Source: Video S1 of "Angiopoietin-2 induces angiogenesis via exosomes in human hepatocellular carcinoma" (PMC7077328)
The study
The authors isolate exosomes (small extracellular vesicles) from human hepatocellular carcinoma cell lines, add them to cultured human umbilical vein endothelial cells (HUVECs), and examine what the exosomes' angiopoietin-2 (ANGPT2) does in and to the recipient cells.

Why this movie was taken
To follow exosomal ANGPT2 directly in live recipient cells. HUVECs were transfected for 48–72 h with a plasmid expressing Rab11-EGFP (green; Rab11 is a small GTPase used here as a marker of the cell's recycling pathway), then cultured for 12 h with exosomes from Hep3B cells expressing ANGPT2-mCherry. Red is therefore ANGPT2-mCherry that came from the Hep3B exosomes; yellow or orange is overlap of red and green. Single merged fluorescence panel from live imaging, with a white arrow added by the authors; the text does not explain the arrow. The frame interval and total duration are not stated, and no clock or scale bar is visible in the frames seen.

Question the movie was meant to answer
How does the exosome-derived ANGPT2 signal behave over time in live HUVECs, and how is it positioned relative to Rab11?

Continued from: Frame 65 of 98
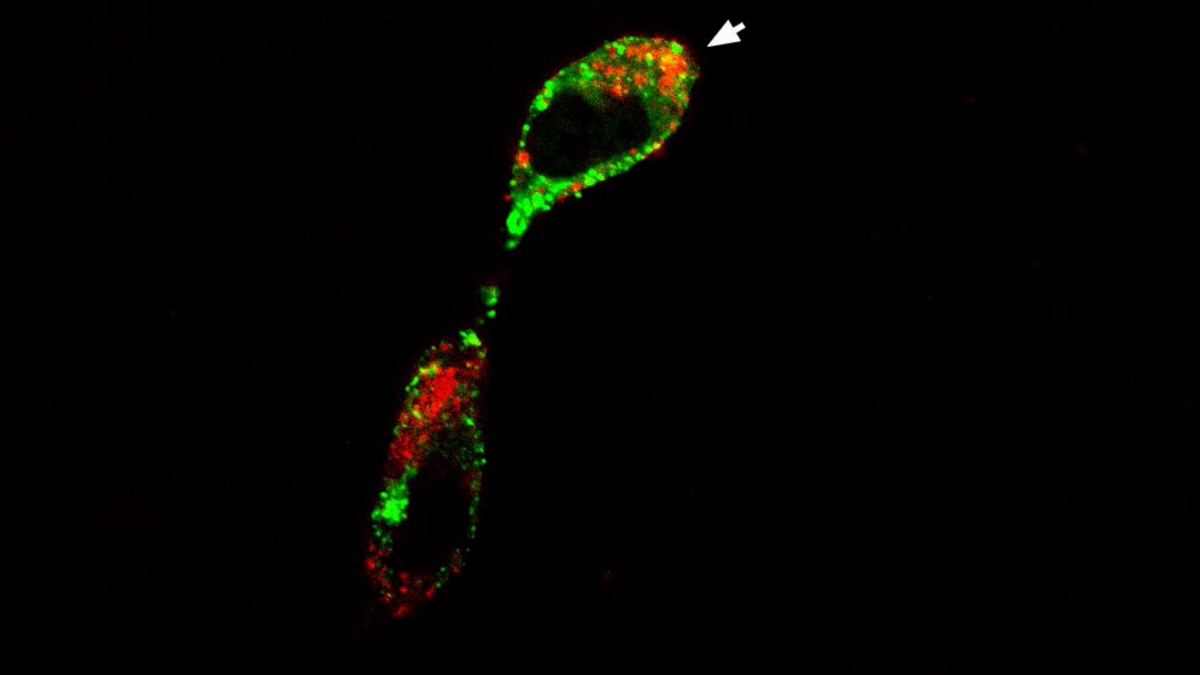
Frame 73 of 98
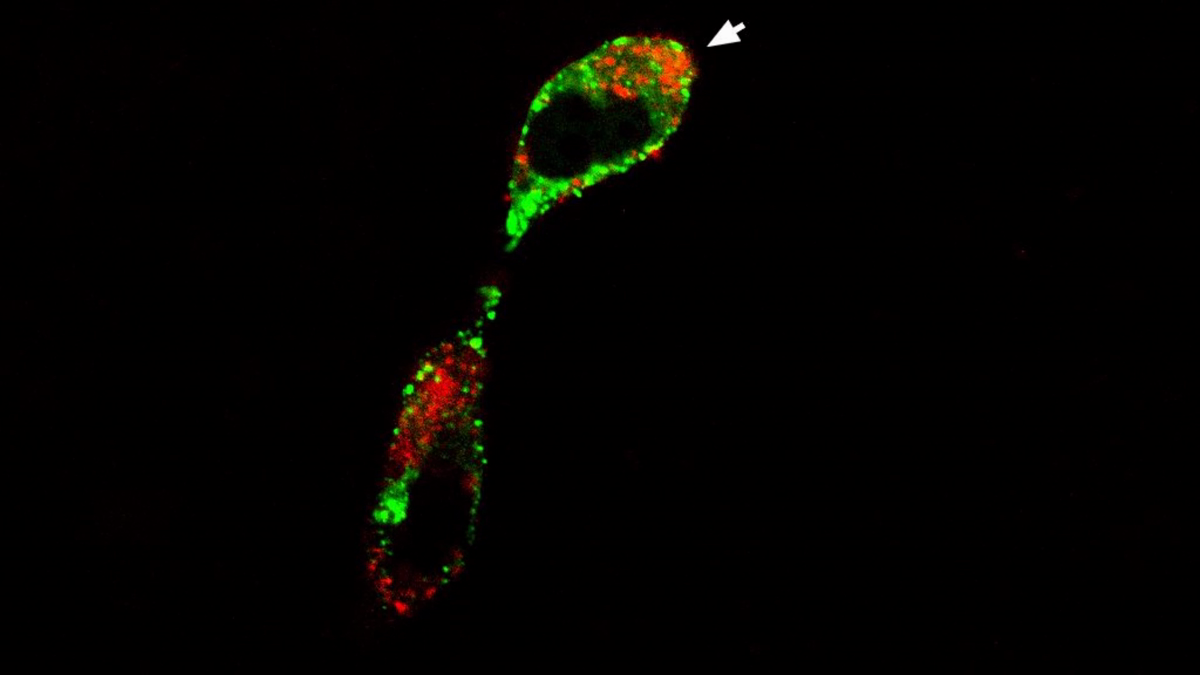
The upper cell now shows ANGPT2 emerging beyond its Rab11-lined edge, on the curved flank below the arrowed pole. The dim fringe beside the long-lasting mixed punctum becomes a distinct body early in the interval and keeps brightening there, by about 70%, although ANGPT2 does not brighten in the cell as a whole. The body carries almost no Rab11 and sits just outside the row of Rab11 vesicles, one of which is still mixed. Cargo may be delivered to the surface here and held, as recycling would predict. A bulging Rab11-free endosome, or exosomes stuck to the outside and coming into focus, would look alike, because the plasma membrane is not labelled.

At the arrowed pole, ANGPT2 clumps persist with Rab11 mostly as small spots between them. The Rab11 ring in the process lasts most of the interval, then narrows into elongated bodies, as a tubule or flexible endosome would.

The lower cell breaks the Rab11 contact at the edge of its ANGPT2 store: the overlapping patches give way to fewer, larger Rab11 vesicles with little cargo, and small mixed spots reappear closer in by the end. The ANGPT2 core loosens without filling with Rab11. At the pole farthest from its neighbour, a Rab11-free ANGPT2 body also brightens. No cargo crosses the bridge.

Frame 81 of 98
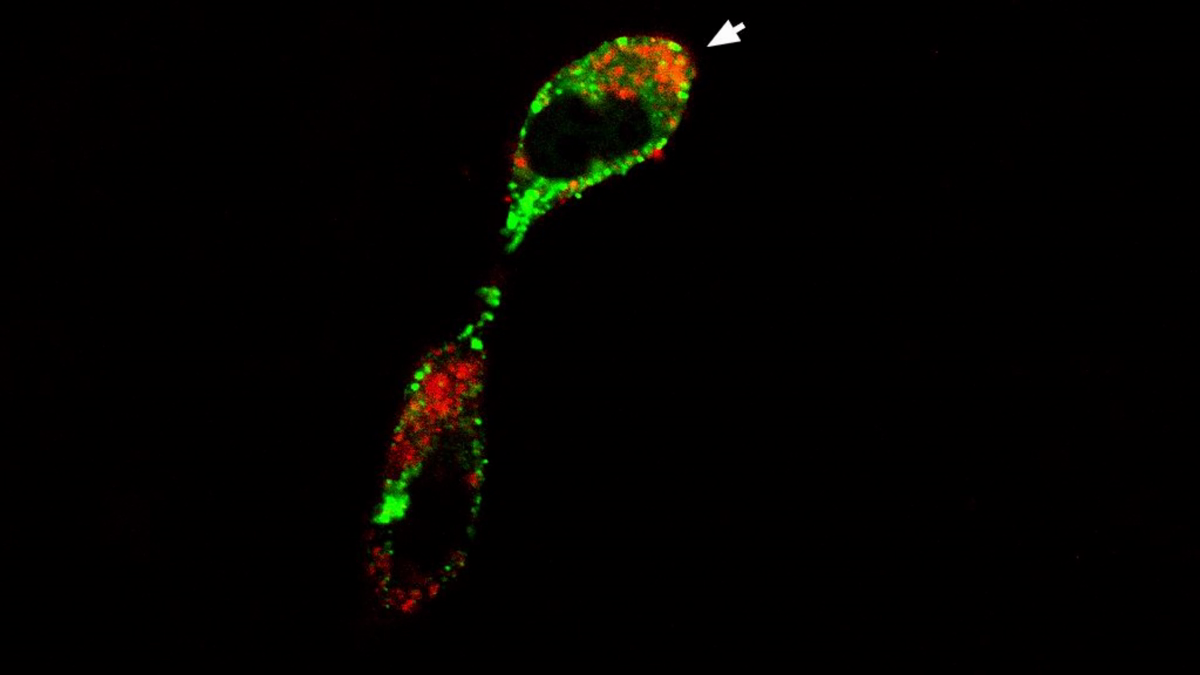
The upper cell's ANGPT2 body on the flank becomes larger and rounder and stays fixed against the outside of the Rab11 vesicle row. The Rab11 vesicles next to it turn from mixed to nearly cargo-free as it brightens. This sequence would fit cargo passing from Rab11 membranes to the surface, but vesicles rearranging beside an unrelated body would look the same, and the body does not detach. ANGPT2 also stays at the arrowed pole, and a few bodies along the cell edge hold their places while Rab11 membranes rearrange nearby.

The lower cell's Rab11 membranes separate again from the ANGPT2 store. The mixed spots at its outer margin are replaced by an elongated, then compact Rab11 body with little cargo, which by the end breaks into a row of small vesicles along the cell edge. A mixed spot inside the cluster appears mid-interval and fades, another brief contact. Late on, the ANGPT2 regroups into larger, rounder clumps, so its loosening was again reversible. At the far pole, the Rab11-free ANGPT2 body persists and changes shape.

Rab11 returns to the lower cell's neck, rising by about 40%, as short rod-like membranes appear beside the compact body at its base, probably recycling tubules or aligned vesicles. They carry no evident ANGPT2 and do not cross the bridge.

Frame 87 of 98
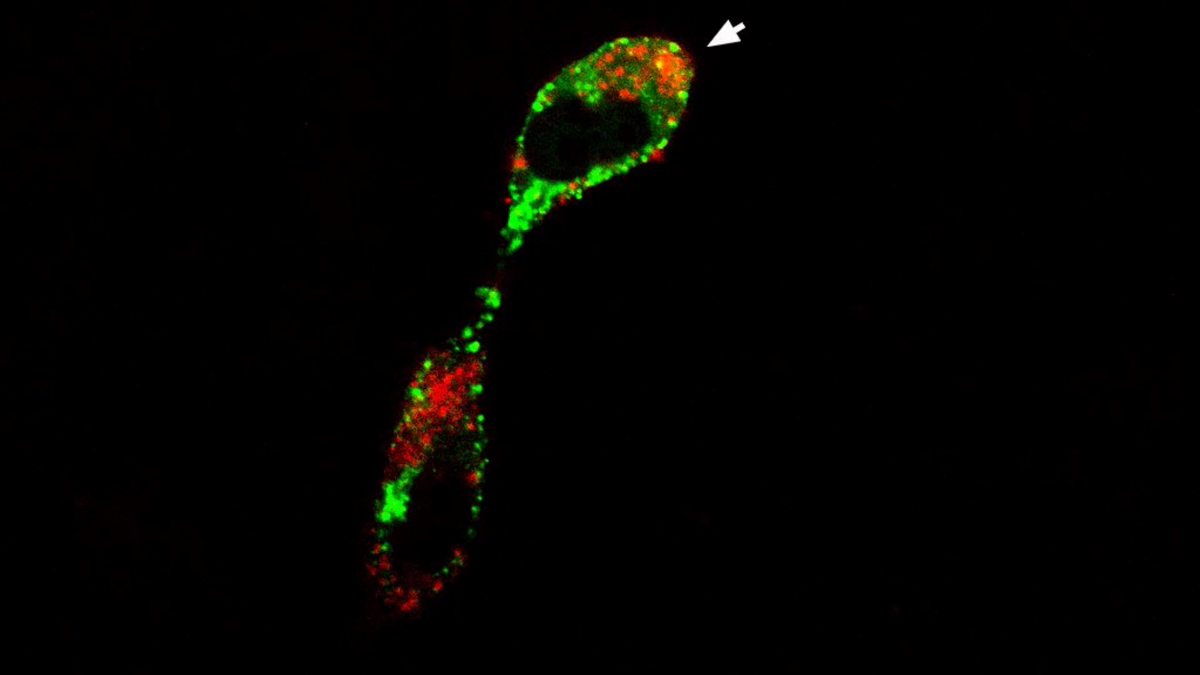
The lower cell is loosening its exosomal ANGPT2 store again: the large, rounded clumps hold at first, then give way midway to a finer, granular mass around a remaining core. Rab11 vesicles along its outer margin lose their neat row, and small mixed patches return there while the core stays largely free of Rab11. This is another round of contact at the edge of the store, without clear loading. At the far pole, the Rab11-free ANGPT2 body is bright through most of the interval and starts to loosen at the end. At the base of the neck, Rab11 rods resolve into two rounder beads, probably tubules dividing or rounding up.

In the upper cell, overlap at the arrowed pole concentrates again into a compact patch with bright mixed spots that lasts to the end of the interval. This recurrence favours a preferred site for Rab11–ANGPT2 contact, perhaps with some shared membrane. On the flank, the ANGPT2 body remains just outside the Rab11 vesicle row, with little Rab11 of its own, and neither moves away nor returns inside. Such persistence suggests material held at the surface or in a bulge, rather than a carrier releasing soluble protein. Very faint Rab11 signal extends from the process into the bridge late on, but no punctum completes a crossing.

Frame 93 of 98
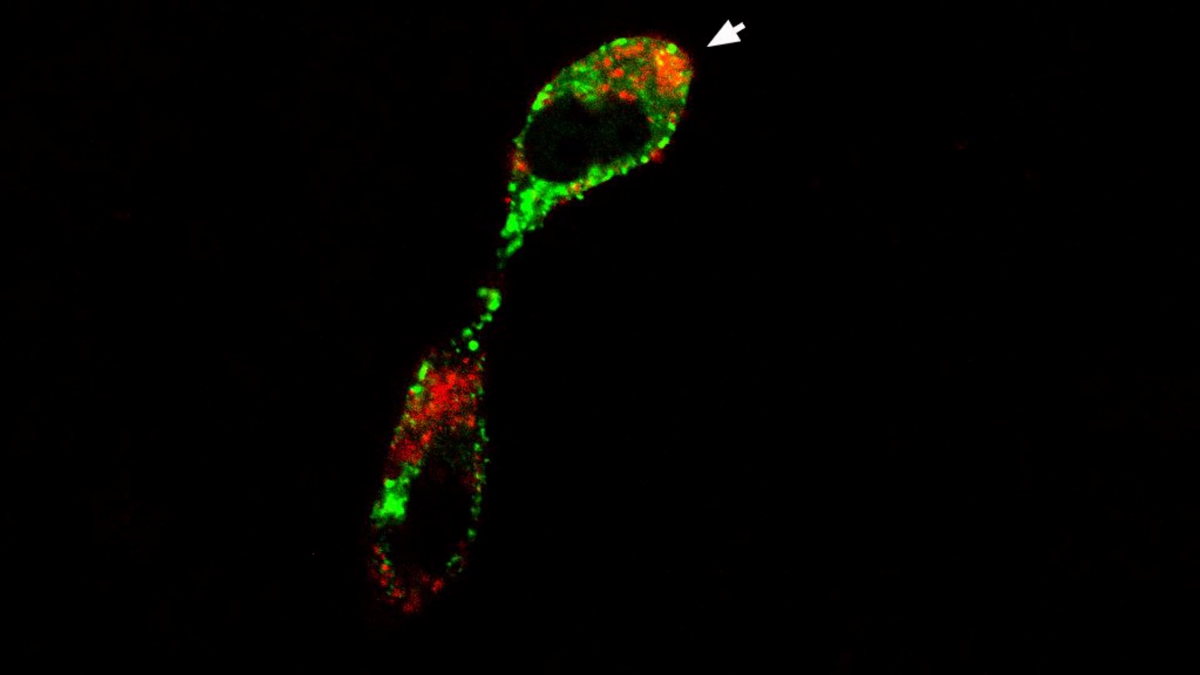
The lower cell loses its distinct ANGPT2 body at the pole farthest from the neighbour: the Rab11-free body spreads and dims to roughly half its peak brightness within a few frames. It could have released its content, broken into smaller endosomes or left the optical section; nothing is seen travelling away. Its Rab11 membranes meanwhile reshape around an ANGPT2 store that stays largely separate from them. In one late step, distinct Rab11 vesicles at the outer margin near the neck give way to a short rod, while larger vesicles on the opposite margin are replaced by finer puncta. The rod is probably a recycling tubule or closely aligned vesicles, and it carries little ANGPT2. The field as a whole changes no more at this step than at others, so fast local Rab11 remodelling is a better explanation than a gap in time.

In the upper cell, the bright mixed spots at the arrowed pole soften into a broader patch, but overlap remains, so the site of contact outlasts the individual spots. The ANGPT2 body on the flank is slightly dimmer but stays just outside the Rab11 vesicle row. Rab11 in the process loosens into a net-like pattern, and the hooked Rab11 body in the neck stays in place. No ANGPT2 punctum crosses the bridge, and recycling remains undemonstrated.

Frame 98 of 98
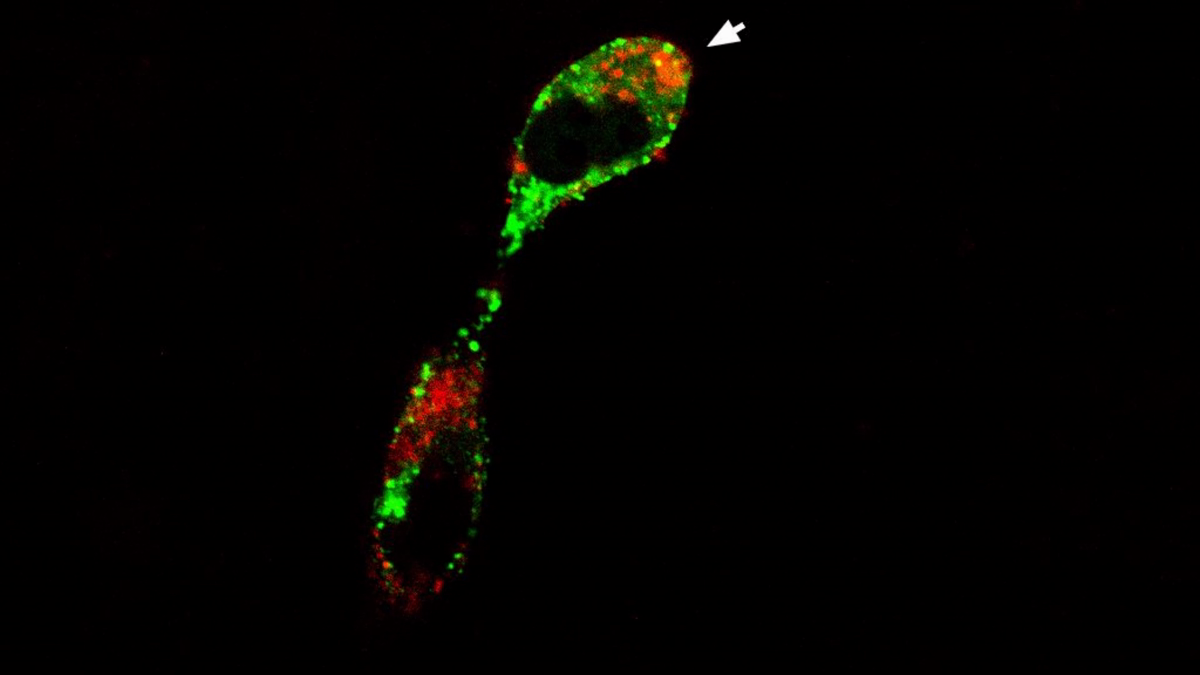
Both endothelial cells end the movie still holding most of their exosomal ANGPT2, while Rab11 membranes keep reshaping around it. In the lower cell, the rod at the outer margin of the store near the neck shortens and breaks into separate vesicles with small mixed patches beside them, probably a tubule dividing or aligned vesicles parting. The two round Rab11 beads at the base of the neck hold their places, without visible ANGPT2, and nothing crosses the bridge. The ANGPT2 core stays granular, the perinuclear Rab11 body stays nearly cargo-free, and the far-pole ANGPT2 body is reduced to a dim haze.

In the upper cell, bright mixed spots sharpen again within the patch at the arrowed pole, where contact has lapsed and returned over the movie. On the flank, the ANGPT2 body still sits just outside the Rab11 vesicle row, where it emerged beside a mixed punctum. This is the nearest the movie comes to cargo reaching the surface, and it would fit Rab11-linked recycling. However, the body never separates from the cell and the membrane is not marked, so contact and partial overlap are supported, while completed release is not.

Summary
Endothelial cells internalise tumour exosomes, and in other systems the cargo is then sorted toward lysosomes or Rab11 recycling endosomes. Uptake happened before filming, since both cells already hold ANGPT2 at frame 1. No frame interval is given, so times are frame numbers; each image is shown twice, giving 49 time points.

In the upper cell, ANGPT2 stays concentrated at the arrowed pole. Overlap with Rab11 there is strong at frame 1, ring-like at 25, in bright spots at 47, weakest about 61–73 and partly restored from 85. On the edge, one mixed punctum comes apart into an ANGPT2 body and a Rab11 vesicle (13–21). Another lasts from about 37 to 65; beside it, from 67, an ANGPT2 body with little Rab11 emerges just outside the Rab11 vesicle row and stays there to the end.

In the lower cell, the ANGPT2 store beside the nucleus repeatedly loosens (21, 33, 73, 87) and regathers (41, 55, 81). Rab11 vesicles contact its margin briefly, while the perinuclear Rab11 body stays nearly cargo-free. A Rab11-free ANGPT2 body at the far pole brightens (71–85), then fades to a haze. Rab11 near the bridge ebbs (25–55) and returns by 89. ANGPT2 signal falls by about a third in both cells; Rab11 does not fall.

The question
The movie answers this partly. Exosomal ANGPT2 remains mostly in the cytoplasm as puncta and clumps that rearrange within stable regions. Its relation to Rab11 is mixed: about 60% of the ANGPT2 area in the upper cell overlaps Rab11, against about 10% in the lower. At the arrowed pole the fine match exceeds chance crowding early and late, but not around 61–73. Some cargo may therefore share Rab11 membranes, but one optical section cannot separate these from crowded neighbours. The flank body (67–98) is the best candidate for cargo reaching the surface, since it appears beside a mixed punctum whose Rab11 vesicles then look cargo-free. It never detaches, and exosomes stuck to the outside and coming into focus remain possible. Secretion is not shown. The arrow marks the pole, not this flank. The legend of the companion film with MHCC97H exosomes claims release of ANGPT2 that colocalised with Rab11.

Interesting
1. The ANGPT2 body outside the Rab11 row may be recycled cargo held at the surface, a bulge, or exosomes that never entered. Its appearance is clear, its meaning is not. Test: label the plasma membrane, use a pH-sensitive tag or extracellular antibody, and deplete Rab11.

2. The two cells handle the same cargo differently. They may be at different stages of sorting, but the upper cell also has about 2.6 times more Rab11-EGFP signal, which raises overlap by itself. The difference is clear, but n = 2. Test: score many cells in three dimensions against Rab11 level, with EEA1 and LAMP1. Separately, Rab11 gathers on both sides of the bridge with little ANGPT2. Rab11 endosomes contribute to abscission in other cells (PMC8933627), so these could be late-dividing daughters or simply neighbours in contact; stain for MKLP1.

3. ANGPT2 signal falls steadily and almost equally in both cells (32% and 33%). In the companion film it falls about 60% in the main cell and similarly in a dim neighbour. A field-wide cause such as mCherry bleaching fits best, and confidence in a biological loss is low. mCherry can also be released from a fusion protein in lysosomes and stay fluorescent (PMC3931630), so signal need not mean intact ANGPT2. Test: vary exposure, image full volumes, and assay the medium for full-length ANGPT2-mCherry.

